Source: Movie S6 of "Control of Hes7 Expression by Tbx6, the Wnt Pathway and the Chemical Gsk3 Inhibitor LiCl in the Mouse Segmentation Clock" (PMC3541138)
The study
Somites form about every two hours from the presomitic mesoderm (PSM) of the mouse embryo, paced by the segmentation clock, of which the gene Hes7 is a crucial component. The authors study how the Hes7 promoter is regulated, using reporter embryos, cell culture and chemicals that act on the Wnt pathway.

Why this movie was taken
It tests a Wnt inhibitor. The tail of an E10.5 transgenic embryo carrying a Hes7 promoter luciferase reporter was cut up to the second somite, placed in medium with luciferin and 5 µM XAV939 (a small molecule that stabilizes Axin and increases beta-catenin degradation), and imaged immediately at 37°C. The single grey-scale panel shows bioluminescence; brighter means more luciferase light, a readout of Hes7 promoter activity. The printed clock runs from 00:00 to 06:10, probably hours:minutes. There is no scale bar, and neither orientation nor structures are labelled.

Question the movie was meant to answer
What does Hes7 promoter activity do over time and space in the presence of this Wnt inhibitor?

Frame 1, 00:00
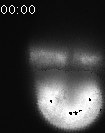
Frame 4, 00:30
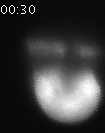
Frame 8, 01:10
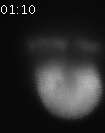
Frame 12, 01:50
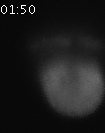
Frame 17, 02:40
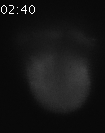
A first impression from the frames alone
The wave already in progress stalls and fades in place instead of reaching the anterior PSM as a narrow stripe. Frames: the arms' anterior margin gains slightly on the older bands during the first one to two hours. The arms then stay broad and dim where they are; they never detach from the tail bud domain as a stripe or cross the gap. Established: a normal wave moves anteriorly, narrows and stops near the next somite boundary. Inference: the arrest may affect cells already committed to the cycle, so Wnt input (or an input depending on it) may be needed to carry a wave forward as well as to launch one in the tail bud. Alternatively, transcription stopped everywhere at once and only reporter decay is seen.

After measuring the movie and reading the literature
Clock wave creeps, then fades under Wnt inhibitor
In one mouse tail given a high dose of a Wnt inhibitor, the glowing wave of segmentation-clock gene activity crept forward a little but never narrowed into a stripe, and then the whole tail dimmed together to nothing; why is untested.

The tests that would separate causes are missing: there is one 5 µM tail and no replicate, vehicle at matched phase, viability control, washout or nascent RNA. What follows is a pattern in 1 tail (2 arms).

A normal Hes7 wave starts broad in the tail bud, moves up both arms of the presomitic mesoderm, and narrows as the tail behind it darkens. Here the U-shaped domain never became a pair of stripes, and by about 8 h little or nothing was left. Registered to the old bands and tail tip, the front crept forward relative to the tip in both arms (47 to 58 and 46 to 53 pixels by frame 17). The gap to the old bands closed clearly only on the left. Both arms widened, and the tail bud kept at least 0.74 of arm brightness.

The method does find waves. In the 1 µM tail the tail/arm ratio fell from 1.12 to 0.45 while the left peak travelled from row 98 to 48, and a new wave rose. All 4 other measured tails brightened again; at least one arm narrowed in 4 of 4, both in 2 of 4. Two results weaken the contrast: the control's ratio fell only to about 0.7, and the CKI-7 stripes detached but scarcely moved. The surest difference is the absence of any later cycle.

For 40 min the arms were nearly constant, partly under saturation, while old bands fell with a half-life near 60 min; the front then declined more slowly than the tail. After 2 h everything faded at similar rates. Regions elsewhere darken with half-lives of 23-37 min, so an instant stop plus reporter decay is not the simplest account, although late decay here (35-37 min in places) approaches those rates. I infer a gradual, tail-wide loss of production, which by itself explains why no stripe forms. Loss of Wnt input, of tissue health or of luciferin cannot be told apart.

The paper reports that 5 µM 'downregulated promoter activity', and Figure S7A shows this tail hourly; it does not discuss the wave in progress. The nearest known result is quick damping of Hes7 luciferase oscillations by the Axin-stabiliser IWR1 in stem-cell-derived mesoderm (PMC5869006). High CKI-7 also lowered Hes7 (PMC2686089). Against a simple Wnt reading, Lfng stayed dynamic in 12/20 mouse explants at 100 µM XAV939 (PMC4601006).

Verdict: the pattern is real in this tail, an ordinary case of Wnt-inhibitor damping; the propagation claim is untested. A decisive test is several vehicle and 5 µM tails with constitutive luciferase, drug added at mid-wave, and intronic Hes7 RNA at 30 and 60 min.

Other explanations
1. Non-specific light loss: sick explant, ATP or oxygen failure, too little luciferin after transfer, or off-target action (about 30%). For: uniform fading including old bands; a single tail; Methods move the tail from luciferin medium to inhibitor medium without saying whether luciferin was kept, and describe no viability control; mouse Lfng stayed dynamic in 12/20 at 100 µM XAV939. Against: arms hold light for 40 min while bands decline; the 4 other measured tails recover.

2. Specific need for Wnt to carry a wave already under way (about 10%). For: no narrowing or crossing in 2 of 2 arms, against the 1 µM tail. Against: tail and arms fade together; the front did advance relative to the tip; the CKI-7 stripes also hardly move yet that tail cycles again; the control's tail/arm ratio falls only to about 0.7, like this tail.

3. Transcription stopped everywhere at time zero and only decay is seen (about 5%). Against: nearly flat arms and unequal early half-lives, decay slower than elsewhere. Delayed drug entry, long-lived mRNA, slowed turnover or early saturation could rescue it.

4. Only a slowed clock (about 5%). Against: no return in 9.7 h.

Drift or display scaling as the whole explanation: unlikely; background is constant near 9 and registration keeps the pattern.

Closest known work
Nearest: PMC5869006 (opened, passages): in ES-derived PSM colonies the Axin-stabiliser IWR1 and porcupine inhibitor C59 quickly dampened Hes7-promoter luciferase oscillation and intensity (n shown per figure, not re-counted here). Same drug class and reporter type; read by PMT in these tests, so no spatial wave.

PMC3541138 (opened): same movie; reports loss of activity only.

PMC2686089 (opened): 200 µM CKI-7 in mouse half-explants strongly reduced Hes7 (5/5) and Lfng (23/28), and Lfng stopped being dynamic (4/4); 100 µM only slowed the clock. Fixed tissue, no single wave followed.

PMC4601006 (opened, passages): 100 µM XAV939 delayed mouse Lfng (19/26), still dynamic in 12/20. Against a simple Wnt-loss arrest.

PMC6607002 (opened, passages): XAV939 raises NICD in cell lines. PMC6078331 (opened, passages): 10 µM XAV939 for 4 h lowers Axin2 (7/7) and cMyc (4/5). PMC11165719 (opened, passages): model; no matching experiment in the passages read.

Left as new: only the spatial detail of how one existing wave fades, in one tail.

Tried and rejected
- Fixed column strips: tissue drifts sideways and the right arm leaves its strip; replaced by domain-relative strips.
- Row-summed profiles: clock text contaminated S5 and some of S1; those peak positions were ignored.
- S7's first hour is saturated (6,758 pixels in frame 1); used from about frame 9-11.
- Tail/arm ratio as a sole discriminator: rejected, because control S1 falls only from 0.92 to about 0.7 before its next cycle (its 0.24 at frame 21 follows a mis-set tail edge).
- Arm width as a sole discriminator: S1 and S2 left arms do not narrow.
- Inferred production as a wave tracker: depends on assumed half-life and jumps back after frame 16.
- 'Complete stall': not kept; the front moves relative to the tip in both arms, relative to the band clearly in one.
- Wave speed in micrometres: no scale bar.

